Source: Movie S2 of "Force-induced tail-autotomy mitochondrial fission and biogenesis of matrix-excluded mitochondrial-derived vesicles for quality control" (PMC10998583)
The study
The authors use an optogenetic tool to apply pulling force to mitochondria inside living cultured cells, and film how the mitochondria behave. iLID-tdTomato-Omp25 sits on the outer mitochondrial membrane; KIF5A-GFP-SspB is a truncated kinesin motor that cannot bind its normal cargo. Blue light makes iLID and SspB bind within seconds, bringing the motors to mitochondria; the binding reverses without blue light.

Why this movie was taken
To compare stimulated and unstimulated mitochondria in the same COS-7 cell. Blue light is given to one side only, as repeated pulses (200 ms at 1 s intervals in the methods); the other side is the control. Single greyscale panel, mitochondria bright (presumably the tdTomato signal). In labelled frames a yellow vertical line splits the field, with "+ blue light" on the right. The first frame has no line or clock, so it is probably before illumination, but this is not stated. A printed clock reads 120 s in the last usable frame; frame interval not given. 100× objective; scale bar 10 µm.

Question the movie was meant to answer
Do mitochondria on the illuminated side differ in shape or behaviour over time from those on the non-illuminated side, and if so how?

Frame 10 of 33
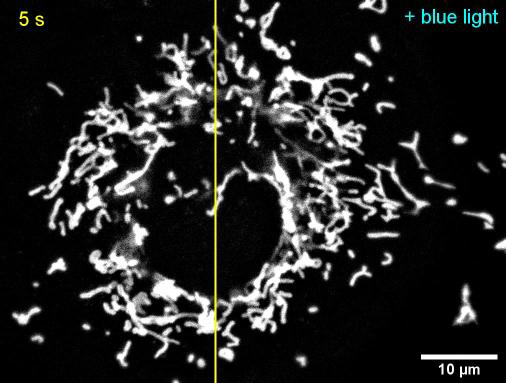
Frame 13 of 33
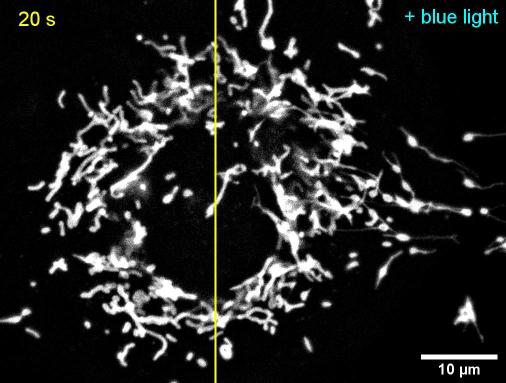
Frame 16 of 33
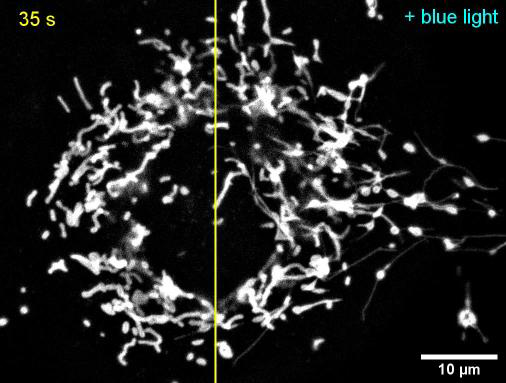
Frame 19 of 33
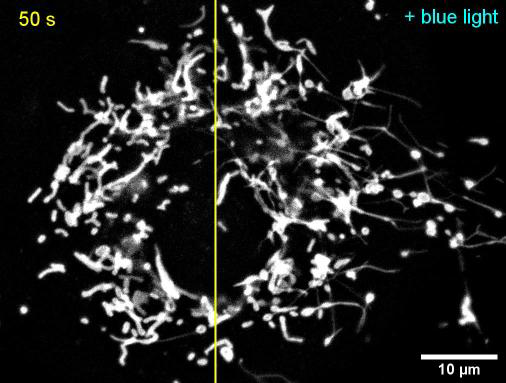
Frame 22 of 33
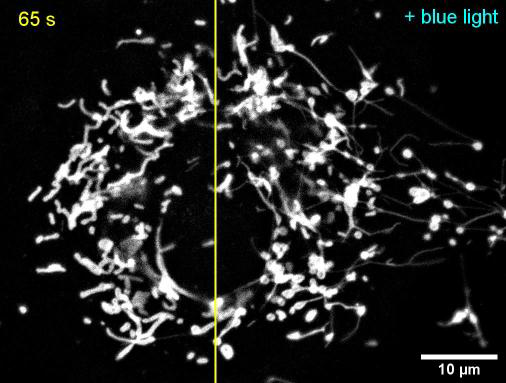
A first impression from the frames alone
Local motor recruitment turns a tubular mitochondrial population into small rounded pieces within two minutes, and the effect largely stops at the light boundary. Seen: lit tubules point outward by 5 s, become bulbs on threads by 20 s, and are mostly round bodies and clumps by 100-120 s. Control mitochondria stay mainly tubular. Separately outlined objects rise from about 43 to 98 on the lit side and from about 33 to 36 on the control side. Inference: sustained pulling on the outer membrane is enough to start thinning, pearling and probably division, and the response is local rather than a cell-wide stress signal. Faint links and overlap make the counts approximate.

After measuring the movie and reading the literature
Pulled mitochondria bead and break on lit side
In the one half-lit cell shown, mitochondria on the side where light attaches motor proteins are drawn into threads and become many small round pieces within two minutes while the dark side mostly keeps its tubes, which is what the source paper already reports.

What cannot be tested comes first. This is one half-lit cell, with no dark baseline (frames 1-9 are one repeated picture), no light-without-motor cell and no matrix marker. The shape change is seen; force and true scission are inferred, with help from the paper.

In this cell the first reader's description holds. Lit tubules change within five seconds, extend outward threads with bulbs by 15-25 s, and end as round bodies and clumps. My segmentation gave 44 to 83 objects on the lit side and 39 to 37 on the dark side. Averaged over three time points, round objects went from 8 to 30 on the lit side and 8 to 7 on the dark side. The count contrast survives low thresholds that keep faint links. It nearly vanishes at a strict threshold (lit 62 to 73, dark 44 to 52), where only rounding still separates the halves. Lit brightness also drops 13%. The doubling is therefore approximate.

Beside the line, rounding rises from 0.03 to 0.21 of area on the lit side and 0.06 to 0.08 on the dark side. The dark side is not inert: one far-left mitochondrion is stretched and beaded, and some threads and beads lie just across the line.

Movie S4, the only other sustained-light movie, shows the same change; the single pulse in S3 gives a weak one. No other movie tests the boundary.

Motor pulling is the best explanation. A drawn tubule takes membrane from the body, which rounds up, and the tubule is then cut; the paper says so itself. Its Fig. S2 shows the motor arriving on mitochondria within a second, and Fig. S3 repeats the outcome with other anchors, dimerisers, a second kinesin and U2OS cells. Division is not produced by force alone: losing DRP1 or MFF leaves tubules but lowers fission from 46.2 to 4.5-12.7 x10^-3 per minute per square micrometre. Locality argues against a cell-wide signal, but light damage confined to the lit half is unlikely rather than excluded, since I found no light-only control and red-dye phototoxicity can bead mitochondria.

Nothing here is new. Fig. 2C shows this cell, Fig. 2D counts fission per half in 20 cells, and the text states the lit-dark contrast. Other light-driven fission uses lysosome tethering; KIF5B tubulation is natural. The observation is real, the interpretation needs narrowing on division, and it is the authors' own headline result.

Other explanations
(1) Local blue-light damage without motor pulling: 6%. For: red-dye excitation beads mitochondria (PMC11853634); no light-only control found. Against: directed outward threads within 15 s, weak effect of one pulse, DRP1-dependent cutting. The several motors and dimerisers show generality but all include blue light and a motor, so they do not remove this rival.
(2) Pieces still joined by dim threads: true of some; as the whole explanation 4%. The lit count rises even at thresholds 20-40, and the paper follows matrix marker through detachment (Fig. 7), in other cells.
(3) Defocus, bleaching or loss from field: contributes to the 13% lit dimming, does not make round bodies.
(4) Packed tubules spreading so that separate units are resolved: contributes to the count. The small, two-sided rise at threshold 180 suggests part of the doubling is unlinking at dim bridges or unpacking; the roughly three- to fourfold rise in round objects is not explained this way.
(5) Spontaneous drift: control correlation at 60 s lag 0.55-0.59, against 0.63-0.66 in dark S3 and about 0.8 in dark S4; lit 0.21-0.33. So the control half is if anything more mobile than dark cells, though scale and sampling differ.

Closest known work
Nearest: PMC10998583 (source, opened): same movie, same result, same explanation. Left as new: only my per-half object and roundness counts and the control-side exceptions, neither a new biological finding. PMC9314359 (passages opened): blue light induces fission by lysosome tethering in HeLa; different cause. PMC7478960 (passages opened): natural KIF5B-driven tubulation, no forced fragmentation. PMC11853634 (passages opened): phototoxic pearl-necklace mitochondria in fibroblasts with red dyes, no motor; a rival. PMC13627768 (abstract only): pearling with a continuous contour. The authors' earlier tool paper (ref. 12) did not come up in search and was not read.

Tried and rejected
Threshold dependence: count contrast holds at 20-130, nearly lost at 180, rounding contrast kept. Dim links as full explanation: rejected. Repeated frames, saturation, brightness: frames 1-9 identical, saturation and 13% lit dimming noted. Gradual rounding across the line on the control side: not found. Control turnover against dark S3 and S4: slightly faster, no claim because scale and sampling differ. Search of the paper for a light-only control or toxicity test: no match to the words tried. An earlier draft said a fivefold rise in round objects; averaging three frames gives about 3.75-fold at threshold 130.

